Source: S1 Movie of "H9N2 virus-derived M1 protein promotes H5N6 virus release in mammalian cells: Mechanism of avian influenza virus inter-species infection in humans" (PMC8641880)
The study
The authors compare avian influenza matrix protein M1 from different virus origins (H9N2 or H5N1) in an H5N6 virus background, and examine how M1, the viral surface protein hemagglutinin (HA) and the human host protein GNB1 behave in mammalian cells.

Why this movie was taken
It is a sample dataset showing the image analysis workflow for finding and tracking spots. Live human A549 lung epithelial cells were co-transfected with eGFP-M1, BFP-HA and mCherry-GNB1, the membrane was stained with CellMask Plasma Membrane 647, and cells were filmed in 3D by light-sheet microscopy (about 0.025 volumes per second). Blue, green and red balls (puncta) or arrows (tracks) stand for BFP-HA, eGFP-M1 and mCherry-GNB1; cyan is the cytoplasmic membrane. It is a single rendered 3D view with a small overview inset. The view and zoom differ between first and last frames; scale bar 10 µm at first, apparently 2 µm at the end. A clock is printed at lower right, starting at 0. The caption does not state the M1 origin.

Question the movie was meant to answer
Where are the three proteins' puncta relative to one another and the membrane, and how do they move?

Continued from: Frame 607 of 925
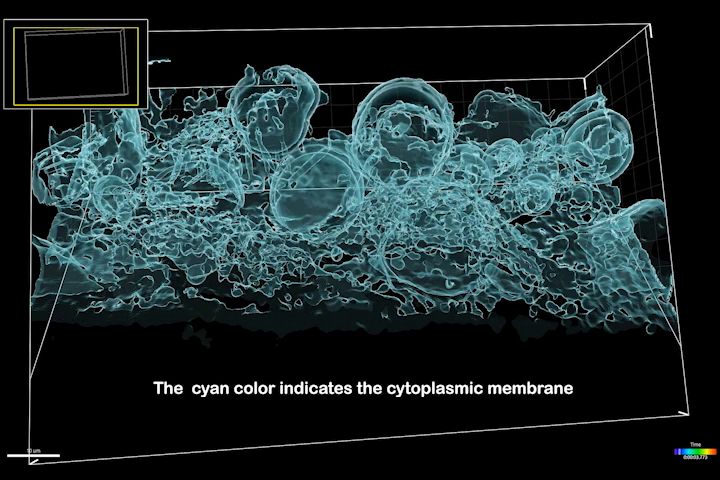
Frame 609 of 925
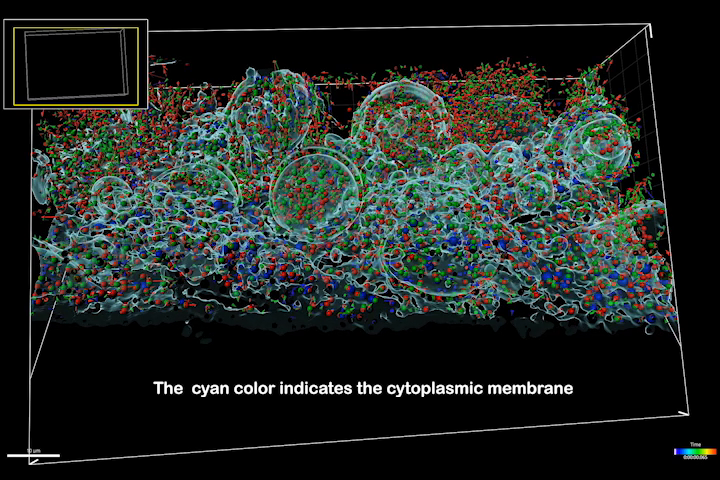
The large rounded blebs hold many M1 and GNB1 puncta but few HA puncta, both in the smooth shell right of the empty wedge and in the shell below it. HA balls cover only about a tenth to a twentieth of the shell area that M1 balls do, whereas in the central spread cell HA and M1 cover similar areas, and HA's larger puncta lie mainly in the spread cells. This fits blebs filling with cytosol and soluble protein while HA stays on secretory or endosomal membranes, which often enter blebs poorly. Detections within a diffuse M1 or GNB1 pool could give the same pattern, and their dense mixing makes close neighbours likely by chance.

Behind the right-hand shell, many GNB1 and M1 tracks rise beyond the reconstructed membrane. They lie where the right-hand rounded cell and its faint balloon were seen, so most probably belong to membrane whose stain falls below the surface threshold. Released particles cannot be excluded, since cells expressing M1 with other viral proteins can shed virus-like particles (PMC5096668).

The clock has dropped from 3.8 s to 0.065 s, so this is an earlier state.

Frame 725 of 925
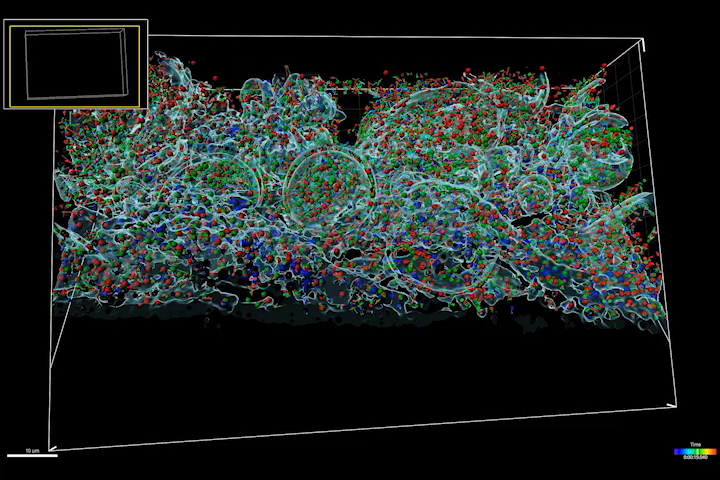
The upper cells keep remodelling while the cells nearer the substrate largely hold, now with the clock running forward from 0.065 s to about 19 s. The tall shell left of the empty wedge collapses between about 4 s and 6 s into a cluster of smaller lobes and stays that way. HA puncta then crowd the lobes, as expected because this is the cell whose HA-rich body contracted away from its balloon at that time. Contraction of the cortex beneath a giant bleb would explain both views. The shell across the wedge, over the central HA-rich cell, widens and loses its smooth dome after about 13 s, becoming a broad, folded surface. The timing matches the flattening of that cell.

That surface now covers much of the M1 and GNB1 cloud behind it, supporting the idea of a dim cell below threshold, through dye uptake or movement. The round shell below the wedge stays smooth and filled with M1 and GNB1, so wrinkling is not universal, as I implied earlier.

A membrane flap at the left edge spreads and then withdraws, probably a transient fold. The larger HA puncta stay low in the spread cells, with no visible delivery to blebs.

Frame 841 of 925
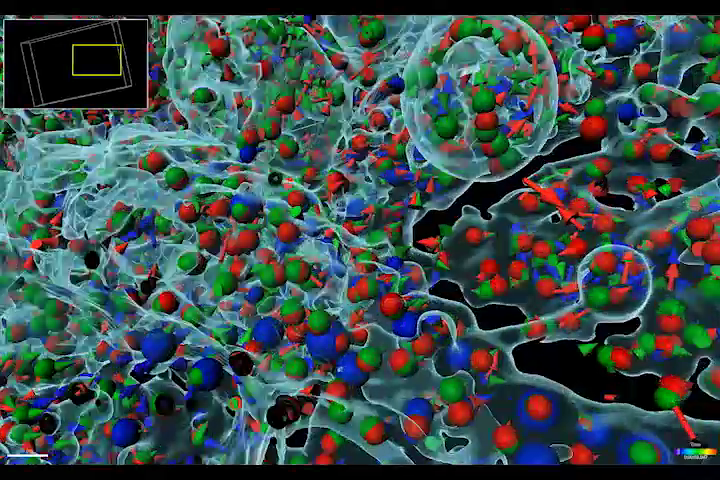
The upper cells keep remodelling to the end of this run while the cells near the substrate mostly hold. Across the empty wedge, the smooth dome becomes visible again and later gains a bump, so its loss was partly reversible, as expected if the cortex can be pushed outward again after retracting. The round shell below the wedge endures. Left of the wedge, long parallel tracks appear in the collapsed cell by about 30 s, again fitting whole-cell displacement rather than independent carriers.

The clock then rewinds from 35 s to below 1 s as the view closes in, and restarts, so the close view at the end is at 3 s and shows an early state. In it, M1 and GNB1 puncta often touch or overlap, and at least one large HA punctum overlaps GNB1. Shared or neighbouring membrane compartments are possible, but chance crowding, depth overlap and the drawn ball size could produce the same pairs. Larger HA puncta lie in the spread cell body, but HA arrows also appear within the outlines of two smooth blebs; if they lie inside, I overstated HA's exclusion. Arrows there point in varied directions, without an evident shared outward route. The dark gaps contain few detections, supporting the view that most puncta are cell-associated.

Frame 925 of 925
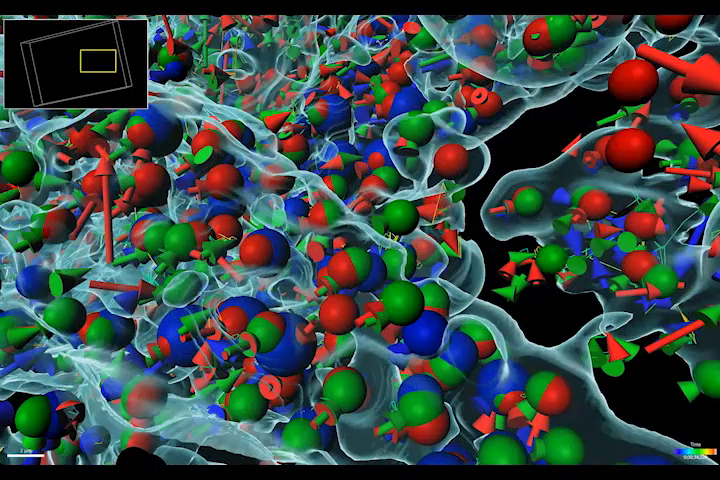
The cells on either side of the dark gap are losing contacts, now followed in close view from 3 s to 34 s on the clock. A hollow bulge grows from the spread cell's edge by about 22 s, while the membrane bridge below still spans the gap, and comes to touch the lobe opposite. The bridge breaks at about 23 s, leaving a short stub on the spread cell, probably by retraction or breakage. The bulge reshapes and later stands clear of the lobe, as transient blebs could, though surface reconstruction can falsely fuse near neighbours.

The lobe's lower edge also withdraws, leaving M1 and GNB1 tracks, and still an M1 punctum, outside the drawn membrane. Thin membrane below threshold is more likely than released protein, so the dark gaps are less reliably cell-free than I suggested.

M1 and GNB1 puncta overlap repeatedly, and some overlap large HA puncta. In the lobe, however, one spot goes from GNB1 alone, to both, to mainly M1, so such pairs may be brief or detection-dependent. Large HA puncta stay in the spread cell. The movie therefore shows close proximity, but neither binding nor a shared route to the surface.

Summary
Transfected A549 cells make BFP-HA, eGFP-M1 and mCherry-GNB1 without infection. The printed clock runs to 35 s, but cells change once per clock second, so it probably counts volumes; at the stated 40 s each, the record covers about 23 minutes.

At 0 s, rounded HA-rich cells and faint giant blebs lie above bright spread cells. At about 4–7 s, the HA-rich body beside the small bright cell parts from its balloon. By 11 s the right-hand rounded cell is speckled, and at 12–14 s the central one flattens. From about 14 s the right-hand cell, then the central one, fills with GNB1-channel signal. Large HA puncta mostly keep their places.

Track summaries at 35 s (frames 239–519) show mostly short, varied paths. The membrane view runs backward to 0.065 s, forward to 35 s, rewinds again, and runs forward to 34 s in close-up. Read forward, some smooth shells become lobed or folded while cells near the substrate change less, and a membrane bridge breaks at about 23 s.

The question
Partly answered. M1 and GNB1 puncta intermingle in cell bodies and blebs, often touching or overlapping, and some overlap large HA puncta (frames 609, 841, 925). Larger HA puncta lie mainly in the spread cell bodies. Many puncta lie within or beside reconstructed membrane, but thresholding, depth overlap and a stain pattern that closely follows M1 prevent firm placement inside or at it.

One small spot with M1 and GNB1 signal, without evident HA, moves up to about 2 µm per volume in the right-hand rounded cell while large HA puncta stay still (frames 1–91). Most tracks are short and variously directed. Long parallel tracks shared by all three proteins in one upper cell (HA and M1 by frame 333, GNB1 by 449) probably reflect whole-cell displacement. The movie shows proximity, but not binding, a carrier shared by all three, or delivery to the surface; without a comparison, it says nothing about M1 origin.

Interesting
1. Rounded cells fill with GNB1-channel signal: the right-hand one goes from dim to near saturation between about 12 and 22 s while dim areas do not brighten (frames 121–211). The rise is clear; whether it is protein concentration, membrane leak, light-induced fluorescence or bleed-through is unknown. Test with a viability dye, single-plasmid cells and reduced light.

2. Early in the replay, smooth blebs hold many M1 and GNB1 puncta but few HA puncta (frame 609). Cytosol may enter blebs while HA membranes stay behind. Confidence is low to moderate, since HA detections in one shell increase by 13 s and HA arrows appear within bleb outlines. Test with free fluorescent protein, Golgi and endosome markers, and fast imaging of new blebs.

3. Upper cells wrinkle, lobe and lose smooth shells, in both the raw view (frames 39–141) and the surfaces (frames 541–725). The agreement in timing makes the change credible; cortical contraction, transfection stress or light damage as its cause is uncertain. Test with untransfected cells, an actin marker and myosin inhibition.

